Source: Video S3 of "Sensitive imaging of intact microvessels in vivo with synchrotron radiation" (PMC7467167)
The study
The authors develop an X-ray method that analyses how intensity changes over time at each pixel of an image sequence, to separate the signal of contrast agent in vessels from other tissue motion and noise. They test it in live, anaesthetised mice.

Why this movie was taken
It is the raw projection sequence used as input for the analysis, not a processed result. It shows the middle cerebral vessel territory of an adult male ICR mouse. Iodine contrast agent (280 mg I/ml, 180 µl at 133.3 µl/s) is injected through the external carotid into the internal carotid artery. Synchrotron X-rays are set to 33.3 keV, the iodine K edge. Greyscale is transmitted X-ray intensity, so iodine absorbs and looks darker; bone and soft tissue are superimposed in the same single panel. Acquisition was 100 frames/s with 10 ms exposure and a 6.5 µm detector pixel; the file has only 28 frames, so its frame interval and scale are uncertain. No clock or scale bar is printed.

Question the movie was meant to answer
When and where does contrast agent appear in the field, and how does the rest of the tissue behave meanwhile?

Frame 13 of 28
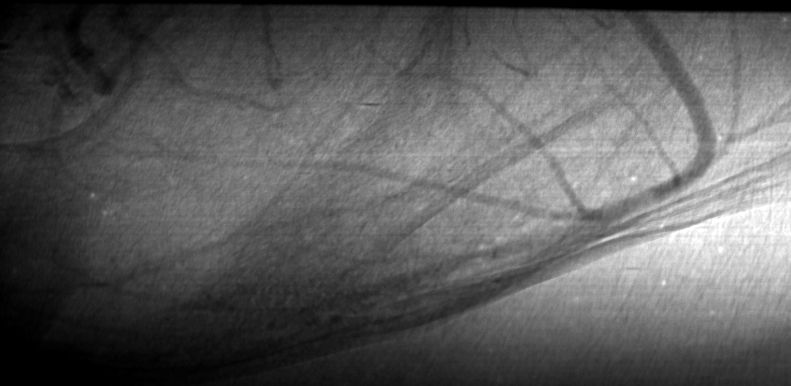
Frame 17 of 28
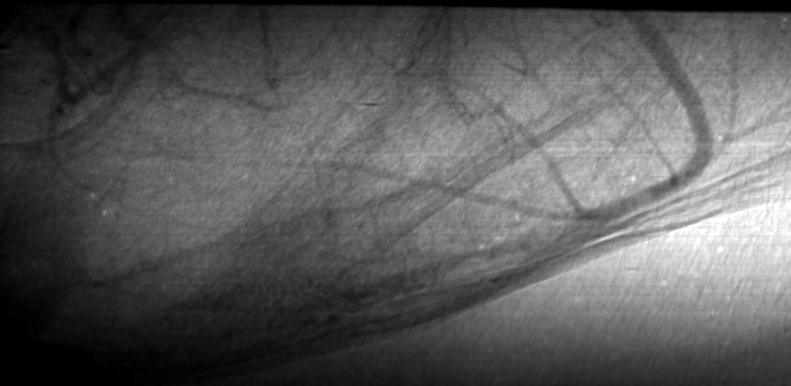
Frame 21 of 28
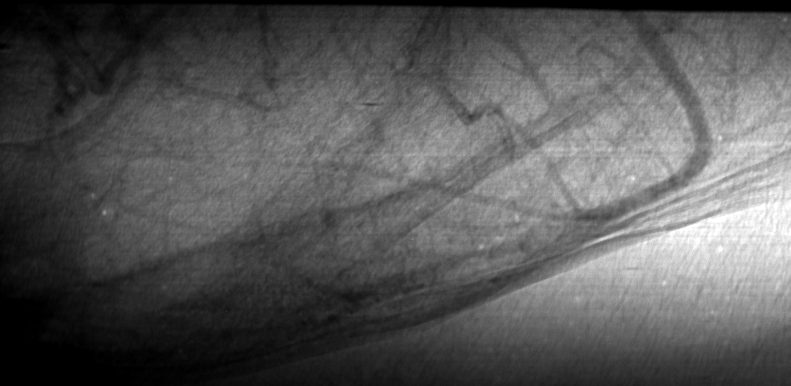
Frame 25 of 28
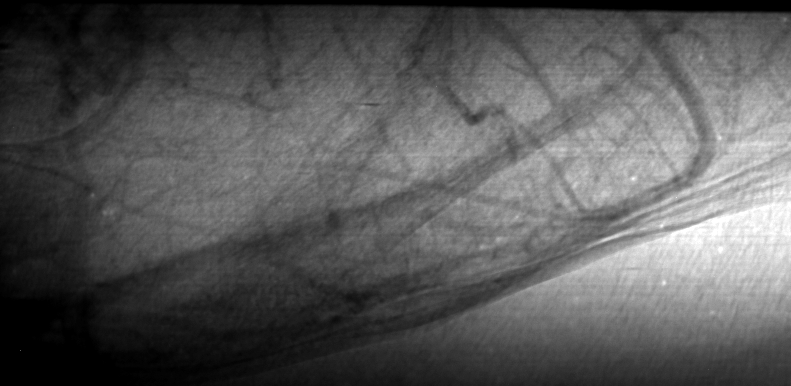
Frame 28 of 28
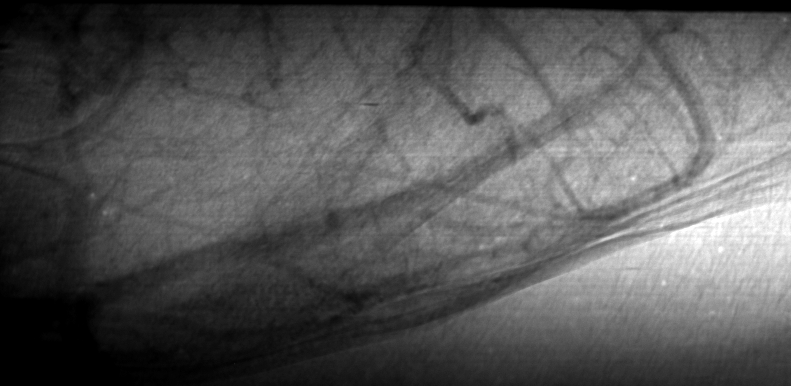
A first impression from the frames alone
The far part of the steep branch seems to lose its contrast while its root stays dense, possibly a collateral boundary moving back. Seen: in frames 5-19 the steep branch can be followed through the oblique band. From about frame 20 mainly a dense root segment remains, ending in a blunt or hooked tip just short of the band, and this persists through several of the three-frame pulses. The bend branch also shortens in frame 21 but partly recovers. Simple forward washout should clear the root first, so loss of the far end first is unexpected. Known: cortical middle cerebral branches connect with neighbouring arterial territories through pial collaterals. Inference: forced injection may have pushed iodine past the normal meeting point, and as pressure fell iodine-free blood from a neighbouring territory flowed back into the far branch. Main alternatives are masking by the late oblique collector and the zigzag vein, which lie near the same line, or a dilute slug held in the far branch.

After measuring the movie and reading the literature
Filling veins hide a still-opaque artery branch
A brain artery branch that seems to lose X-ray dye from its far end mostly keeps it; late-filling veins beside and across the branch, plus flickering dilution seen through the arteries measured, make it look cut off.

Late in this angiogram of one mouse, one cortical branch of the presumed middle cerebral trunk looks cut off. Its root is dark and seems to end in a hook before a broad band. The first reader suggested iodine-free blood returning through a collateral. Two tests come first because they could not be run: flow direction cannot be measured at this frame spacing, and there is only one projection.

After registration and log subtraction the branch continues across the band through frame 25 and is traceable in frame 28. Against the flank away from the zigzag vein, four of six stretches keep at least 87% of their density, including the one just past the crossing and the farthest measurable one. Two neighbouring middle stretches fall to about half in frame 28. One falls on both flanks and in absolute density, which goes against my reading; the fall lies inside the displaced-line spread, but that spread is too wide to exclude a half loss there. The flank was chosen knowing where the veins lie, and the vein-side flank gives apparent loss just past the crossing. A retreating boundary should nonetheless clear the farthest part first, and that part is retained.

Over the same frames the band gains about fourfold and the zigzag about ninefold, and the hook is a late venous loop. Figure 6 of the paper draws the branch as a continuous artery and these structures as veins. The text says veins may obscure arteries that still carry agent. Masking is therefore the likeliest cause.

Rechecking corrected one of my statements. Dips in frames 21, 24 and 27 are not motion. Density fluctuates with an apparent three-frame period in all four vessels measured, mostly by 8-13%, from about frame 17. The dips appear to travel backward, but along the trunk too, and forward travel fits equally: the far end correlates best one frame after the root. Figure 1b, at the full rate, shows late spikes about six raw frames apart, or roughly 1.6 movie frames, which would produce such an illusion (inferred). The nearest work on cardiac-rate angiographic fluctuation warns of frequency alias.

Video S1, the one testable comparison, keeps its distal branches to frame 29. Masking with pulsatile dilution is about 85% likely; a collateral boundary about 5%. What remains new is only a measurement on one branch in one animal. Low interest.

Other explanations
1. Collateral boundary moving back: about 5%. For: fall at s 152-180; apparent backward phase of the late dips. Against: s 180-194 retained, filling forward, phase also backward along the trunk and directionally ambiguous, dips recover each cycle.
2. Local dilution of the middle stretch by a forward slug or a tributary: about 8%. For: progressive fall 0.105, 0.093, 0.081, 0.059 at s 152-166; dips at s 180-194 one frame after the root. Against: within the null range; three-frame amplitude at s 152-180 not above tissue.
3. Motion or registration alone: about 2%. Frame 26 is depressed at several sites and was excluded as a check, but the three-frame dips do not follow the 5.6-frame motion.
4. Intensity artefact: below 1%; bright corner 93.5-97.7 grey levels, no step at frame 20.

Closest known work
PMC7467167 (source, opened): same movie; gives vein masking in general terms; does not measure this branch or its late dips. PMC5687712 (opened by keyword): cardiac-frequency fluctuation in brain angiograms, requiring sampling well above heart rate, with frequency and motion alias; human and piglet, not mouse X-ray. PMC8733992 (opened by keyword): same kind of mouse brain X-ray angiography; nothing on branch-end loss in the passage returned. PMC10621965 (opened by keyword): simulated collateral flow reversal after occlusion; a model. PMC6691378 (abstract opening only). Left as new: only the measurement on this one branch.

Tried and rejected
(1) Two-sided flank subtraction: suggested distal loss, but one flank holds the zigzag vein. (2) Gaussian plus quadratic fit: null sd 0.05-0.06, simulated loss did not reach zero. (3) My earlier reading that dips in 21 and 27 were motion: WITHDRAWN; frame 24 dips with little motion and the period differs. (4) Reading wave direction from the dips: rejected as ambiguous. (5) Right flank, adopted, was chosen after seeing vein positions, so it is not blind.

